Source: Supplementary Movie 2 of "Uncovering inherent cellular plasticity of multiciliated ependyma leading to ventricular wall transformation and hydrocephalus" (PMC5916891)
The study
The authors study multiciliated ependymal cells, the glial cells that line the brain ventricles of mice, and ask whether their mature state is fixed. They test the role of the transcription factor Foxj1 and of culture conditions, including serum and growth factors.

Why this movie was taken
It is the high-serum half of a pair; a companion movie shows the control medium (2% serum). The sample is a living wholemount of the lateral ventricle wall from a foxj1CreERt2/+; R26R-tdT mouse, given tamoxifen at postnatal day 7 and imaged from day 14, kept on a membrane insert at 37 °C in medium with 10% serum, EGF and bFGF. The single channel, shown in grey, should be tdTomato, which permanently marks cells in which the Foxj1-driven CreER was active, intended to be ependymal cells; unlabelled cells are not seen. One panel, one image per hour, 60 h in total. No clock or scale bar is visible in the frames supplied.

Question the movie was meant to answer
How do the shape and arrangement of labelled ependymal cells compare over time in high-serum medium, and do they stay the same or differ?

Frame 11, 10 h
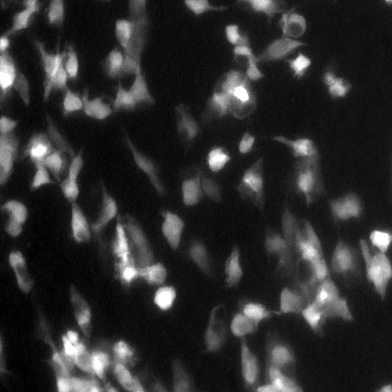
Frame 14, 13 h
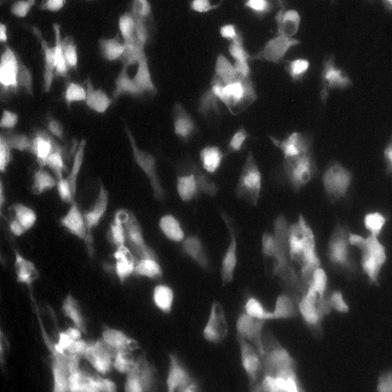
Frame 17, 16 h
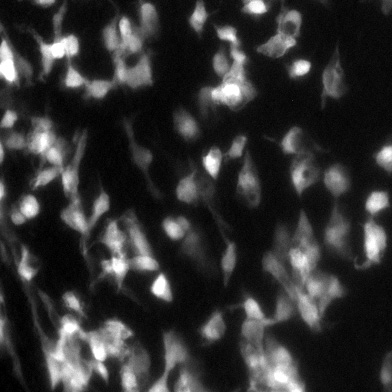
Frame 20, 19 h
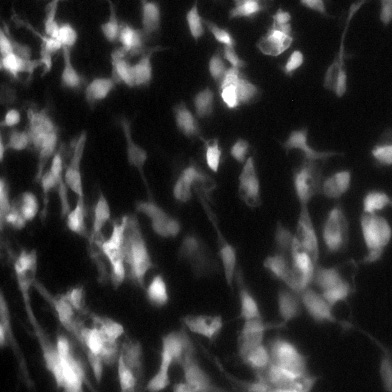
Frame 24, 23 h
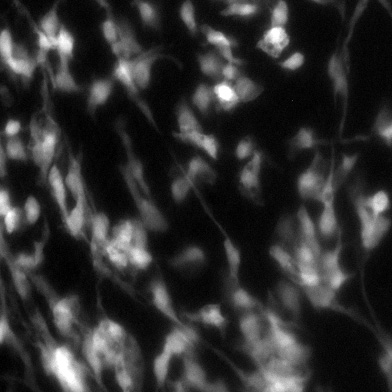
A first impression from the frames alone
A thin pioneer process precedes the left tract by more than ten hours. Seen in the close-ups: a faint line is present above the bottom cluster by 8-10 h and is a clear straight fibre by 11-13 h. It reaches the left hollow cell by about 15-18 h, where a second limb makes an inverted V. Parallel bodies and processes then fill the same region and direction by 25-28 h. Inference: one early process could act as a track or tension line that recruits followers by contact guidance, so that tissue order grows from a few pioneers and not from simultaneous turning of all cells.

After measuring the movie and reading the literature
Early fibre is real; pioneer role is unsupported
One thin cell process does appear in the lower left hours before that area fills with parallel strands, but of the three other early strands I could separate there only one touched it, and the cells already shared nearly the same axis at the start.

The tests that would decide whether this fibre guides other cells, cutting it and imaging every 10 minutes or less, cannot be done with this file. What can be checked is whether the fibre is there, whether it was first, and whether later strands gather on it.

It is there. In one explant grown in high serum, a wedge leaves the bottom cell cluster at 7-9 h and becomes a fibre about 28 um long by 11-12 h. A contrast probe separates it from random lines in frames 12-19, not in frames 8-11. It meets the hollow cell at 11-12 h, earlier than reported, and can no longer be identified securely once the tract has formed. Drift and a brightness change overlap its onset.

It was not clearly first. A parallel spindle about 70 um away is faint at 0 h and clear before the fibre; a second cell there extends only later, at 14-16 h. In the lower left I could separate three other early strands. One touches the fibre's ends; two lie across a dark gap and begin at about the same time. Across the field, 103-142 new segments were no closer to existing ones than shifted copies at any of three thresholds, while planted following was detected.

The direction was largely present beforehand: axis 103 deg at 0 h, 106 deg at 55 h, with coherence rising from 0.28 to 0.46. Low-serum tissue also began with an axis, which faded, and dissociated cells showed little common direction. That high serum supplies elongation and the tissue supplies direction is my inference from single movies.

Some results point the other way. Alignment rose most near the fibre, though 9-21% of random positions did as well. The local axis turned by about 15 deg, and top-left order fell before recovering. One central cell comes to lie beside the spindle's foot. Ridge detection often missed the fibre. Local guidance or contraction therefore remains possible.

The source paper shows this field in Fig. 6b and process growth in Fig. 6c and calls the change relatively uniform; Supplementary Fig. 9a shows elongated cells in culture. Nothing I read there analyses alignment or order. The nearest other paper reports that normal ependymal cells are elongated and mutually aligned. What remains is an ordinary early process in tissue that already had a direction.

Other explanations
1. Pioneer recruits followers by contact guidance, about 8%. For: temporal order, local gain in alignment, 1 of 3 strands touching, one cell beside the spindle's foot. Against: 2 of 3 strands separate, no excess proximity, ordinary seed statistics.
2. Tension or tissue contraction orients cells, about 12%. For: inward displacement, fitted dxx -0.058 and -0.042 in the first two 8 h windows; local turning of the axis. Against: small, noisy fits that change sign later; could be explant settling.
3. Focus or drift reveals existing fibres, about 10% as the whole account; a contribution is likely. For: drift and brightness change at 8-12 h; the left-edge strand moves in with the field edge. Against: neighbouring cells are sharp earlier and the fibre lengthens frame by frame.
The axis itself may come from epithelial polarity, vessels, neuroblast chains or axons; one channel cannot separate these.

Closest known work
PMC5916891 (source, passages opened): same field and process growth; no test of order or guidance.
PMC11870595 (opened; preprint), the nearest other paper: wild-type multiciliated ependymal cells are elongated and aligned with neighbours, nearly orthogonal to the A-P axis. A possible source of the starting axis; no serum or transformation, and this movie is not registered to anatomy.
PMC7823609 (opened): review of glia on aligned artificial fibres, not on a sister cell's process.
PMC7672226, PMC12247727, PMC11923915 (search abstracts only): neurite scaffolds in cochlea; nematic order in glioma and neural progenitors.
Left as new: only the hourly onset of one process and the measured sharpening of an existing axis in one explant; neither is a new kind of result.

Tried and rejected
Automated ridge tracking of the fibre missed or merged it in many frames, so a line probe was used. The left-edge strand did not pass that probe (0.53-0.67 against a random 95th percentile of 0.63-0.90), but cross-profiles resolve it as a separate peak from about 14 h; its start at 11 h is weak and near the image edge. A first proximity test found new segments farther than null (p=0.001); with three thresholds and a planted control, two again gave farther and one no difference. I read this as no attraction, not avoidance, since the ridge method and the exclusion zone limit it. Alignment gain was repeated with four definitions and with the spindle as seed (20-34% of random seeds as good). Onset maps were too noisy to show a spreading front. Strain fits were too noisy to support tension. The first coherence script stopped at Movie 5 and was rerun.

